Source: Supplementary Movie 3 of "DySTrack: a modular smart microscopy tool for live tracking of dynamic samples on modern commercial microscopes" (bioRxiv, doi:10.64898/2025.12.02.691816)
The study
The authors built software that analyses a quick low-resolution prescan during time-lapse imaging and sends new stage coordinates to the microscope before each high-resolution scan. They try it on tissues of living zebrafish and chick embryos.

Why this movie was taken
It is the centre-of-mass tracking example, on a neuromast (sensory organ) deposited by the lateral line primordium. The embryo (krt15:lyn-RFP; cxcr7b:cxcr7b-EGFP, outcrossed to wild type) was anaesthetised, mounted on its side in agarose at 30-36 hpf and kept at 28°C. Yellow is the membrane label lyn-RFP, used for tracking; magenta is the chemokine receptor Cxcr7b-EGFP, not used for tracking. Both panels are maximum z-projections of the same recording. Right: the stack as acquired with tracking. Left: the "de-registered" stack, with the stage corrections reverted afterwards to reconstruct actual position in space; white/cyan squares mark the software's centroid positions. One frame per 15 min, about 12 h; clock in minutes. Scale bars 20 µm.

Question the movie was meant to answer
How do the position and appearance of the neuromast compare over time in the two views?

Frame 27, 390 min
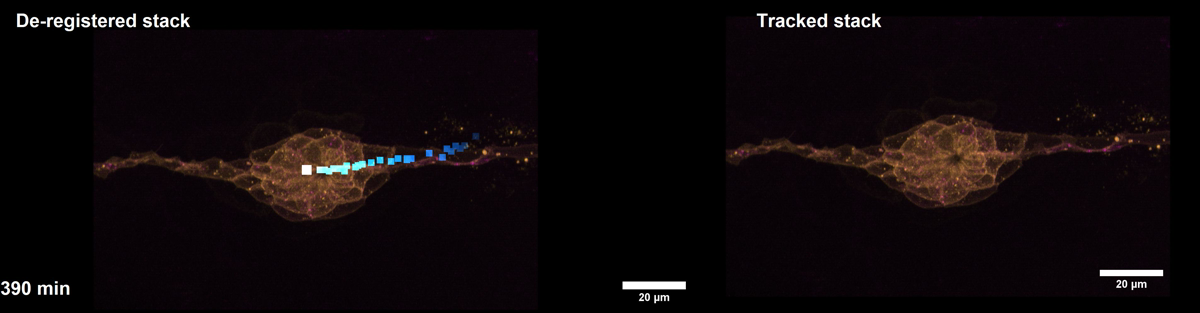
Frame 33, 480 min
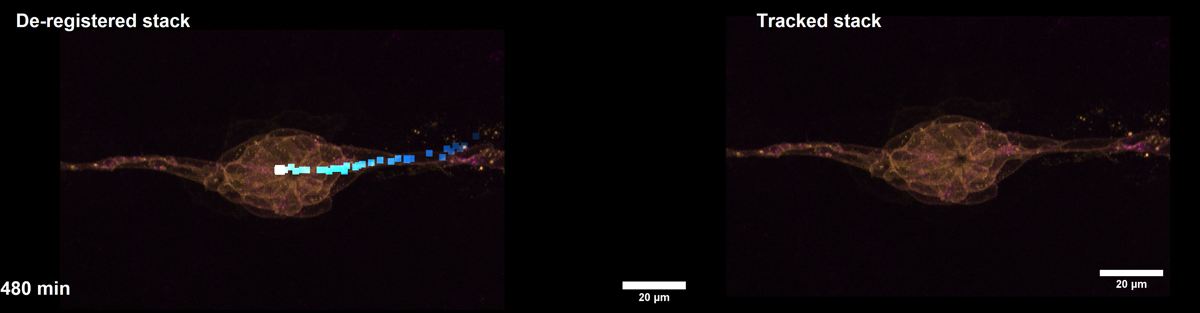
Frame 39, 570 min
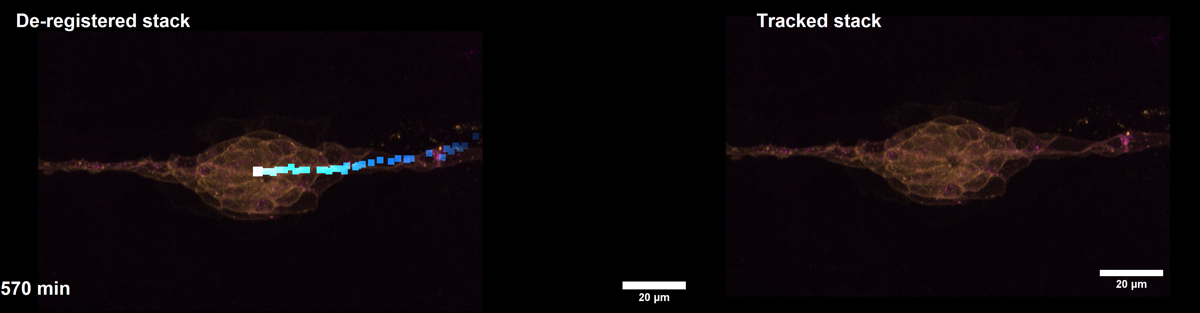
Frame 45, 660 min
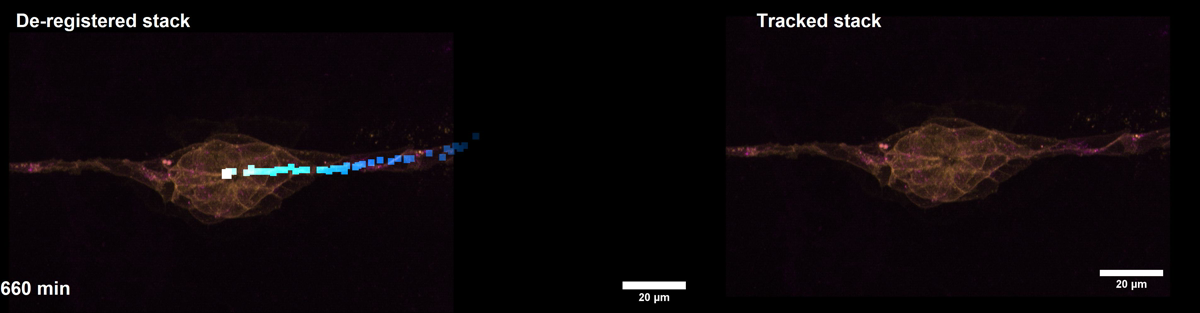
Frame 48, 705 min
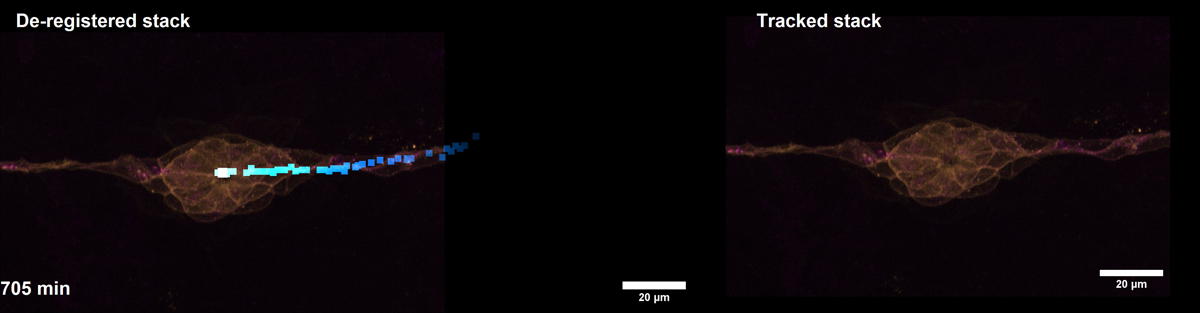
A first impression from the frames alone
Bodies carrying both labels appear at the organ, condense, pair up and leave together with finer puncta. Seen: a faint body at 585 min becomes two bodies by 600 min. One is a diffuse sphere about 4 µm across. They shrink and brighten by 615 min and lie paired at the strand junction at 645-660 min. At least one is on the other flank by 675 min, and bodies and puncta lie beyond the rosette by 690 min. The strands, skin outlines and rosette cells do not share this motion. Inference: this resembles phagosomal processing of lyn-RFP/Cxcr7b-EGFP-positive corpses or fragments inside an unlabelled macrophage that visits and then departs. EGFP usually quenches in acidic phagosomes, so bodies still bright for both labels would be recently engulfed, incompletely acidified, or not engulfed at all. No dying source cell is seen in the organ, so the material may have arrived with the carrier.

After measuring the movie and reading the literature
Two shrinking two-colour droplets visit, then leave, organ
Late in one movie of one embryo, two round bodies carrying both fluorescent labels appear beside and over a young fish sense organ, shrink and brighten, come together, cross to the other side and leave near a stream of fine granules, most simply explained by an unseen scavenger cell digesting cell debris, which was not tested.

A zebrafish neuromast was filmed for 12 h to demonstrate stage tracking. Near the end, two round bodies carrying both labels turn up at its pole. The observation holds for one episode in one embryo. Its proposed cause, a macrophage, could not be tested here: no phagocyte marker, depth, fast sampling, single-label control or pH sensor is available.

Seen. At 585 min a faint filled disc 4.2 um wide sits beside the pole, and a fainter one already lies over the rosette, one frame before the reader placed it. By 615 min the first has narrowed to 2.4 um and its EGFP-channel excess is up about sixfold; the second sharpens in the same frames. Diameter cubed times intensity is level within about 45% to 630 min, so concentration of a fixed load is enough, then falls four- to fivefold, which it does not explain. The bodies are not a rigid pair: 12, then 19, then 8 um apart before lying about 2 um apart at 645 min. By 675 min one is on the opposite flank; by 690 min both lie outside the organ beside a column of fine granules about 25 um long; by 705 min only a few granules remain at the frame edge. Fifteen granules were counted at 690 min, against 0-1 in frames 17-45 and up to 9 in the noisier early frames. The rosette's colour is constant, so this is not a display artefact.

Inferred. Convergence, crossing and exit suggest one motile unlabelled cell with cargo, most likely a macrophage (about 0.6). Against this, the bodies separate first, no outline is visible, and the granules are RFP-coloured while the bodies are EGFP-rich. Two carriers, autofluorescence or passive movement remain possible. Partial likeness exists in the same movie: an RFP-coloured sphere narrows, brightening only part of the time, and a granule cloud visits the other pole at 480-540 min. The body ratio rises first, from 0.83 to 1.21, and then falls only to about 1.0. There is thus no sign of strong quenching, but no pH can be read. Whether the material came from the organ is open.

Known. The source paper does not mention it; Fig. 1e shows unannotated puncta beside another neuromast. Macrophages beside uninjured neuromasts and their uptake of debris are published, as are crawling along the line and shrinking corpses or vacuoles in macrophages. This is probably an ordinary clearance event. The two other movies opened cannot test it. The original z-slices and an mpeg1 reporter would settle it.

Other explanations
1. Two carriers, or two unrelated bodies that happen to meet (0.12). For: they first separate (12 to 19 um). Against: shared timing of brightening and exit; one episode cannot exclude chance.
2. Autofluorescent or pigment granules seen in both channels (0.12). For: both channels rise together, both bodies alike, B/G unlike any labelled tissue measured. Against: other bright debris is RFP-coloured (0.4-0.6). No unlabelled control.
3. Free corpse or blebs moved passively (0.08). For: no visible carrier. Against: 13 um lateral move in 15 min, crossing and exit while tissue stays put.
4. Neutrophil or other motile cell (0.07): not excluded. Keratinocyte uptake is unlikely because the bodies leave.
5. Acquisition or display artefact (about 0.01): stable colours, sharp edges, independent displacements.

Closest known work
Nearest: PMC7820375 (opened, passages). Macrophages sit within 25 um of uninjured neuromasts and internalise hair-cell debris after neomycin. Same: phagocyte at neuromast, cargo uptake. Differs: 6-7 dpf, drug injury, labelled macrophages. Left as new: only a description, in one embryo not deliberately injured, of two EGFP-rich bodies condensing and leaving.
PMC9285731 (opened, passages): macrophages patrol the injured lateral line, hold green fragments and crawl between interneuromast and Schwann cells. Differs: ablation or later stage; carrier seen.
PMC7612538 (opened, passages): fly macrophage corpses shrink while GFP quenches, maximal acidification about 25 min. Differs: here the EGFP ratio does not collapse.
PMC9203271 (opened, passages): macrophage macropinosomes shrink to about 20% volume, dye up about 50%. Differs: cultured cells, fluid uptake.
PMC10911276 (opened, only a reference entry returned): nothing rests on it. PMC13250125 (not opened; abstract opening): gastrosome processing by microglia in zebrafish brain.

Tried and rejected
Display jump or drift as cause: rejected. Gaussian fits failed or were unstable on faint or crowded bodies, so half-maximum areas were used, which are also affected by bright surroundings (body b, 585 min) and by crowding (660 min gives 2.1 um for each of two touching bodies). Dying source cell in frames 36-44: none seen by eye; not a null, no positive control. Same carrier at 33-37 and 40-47: not demonstrable, it is out of sight at frames 36 and 38-39. The frame-33 cloud box overlapped the strand, so its ratio 0.66 is not used. The comparison sphere of a check is imperfect: its track slips at frame 19, frames 14-15 carry the display jump, and it does not brighten after frame 13 although still narrowing, so it supports shrinkage better than condensation. The dark void at the pole as carrier: not supported, present at frame 36 and still there at 47-48. Checks gave no usable output and a check only a file count; rerun.

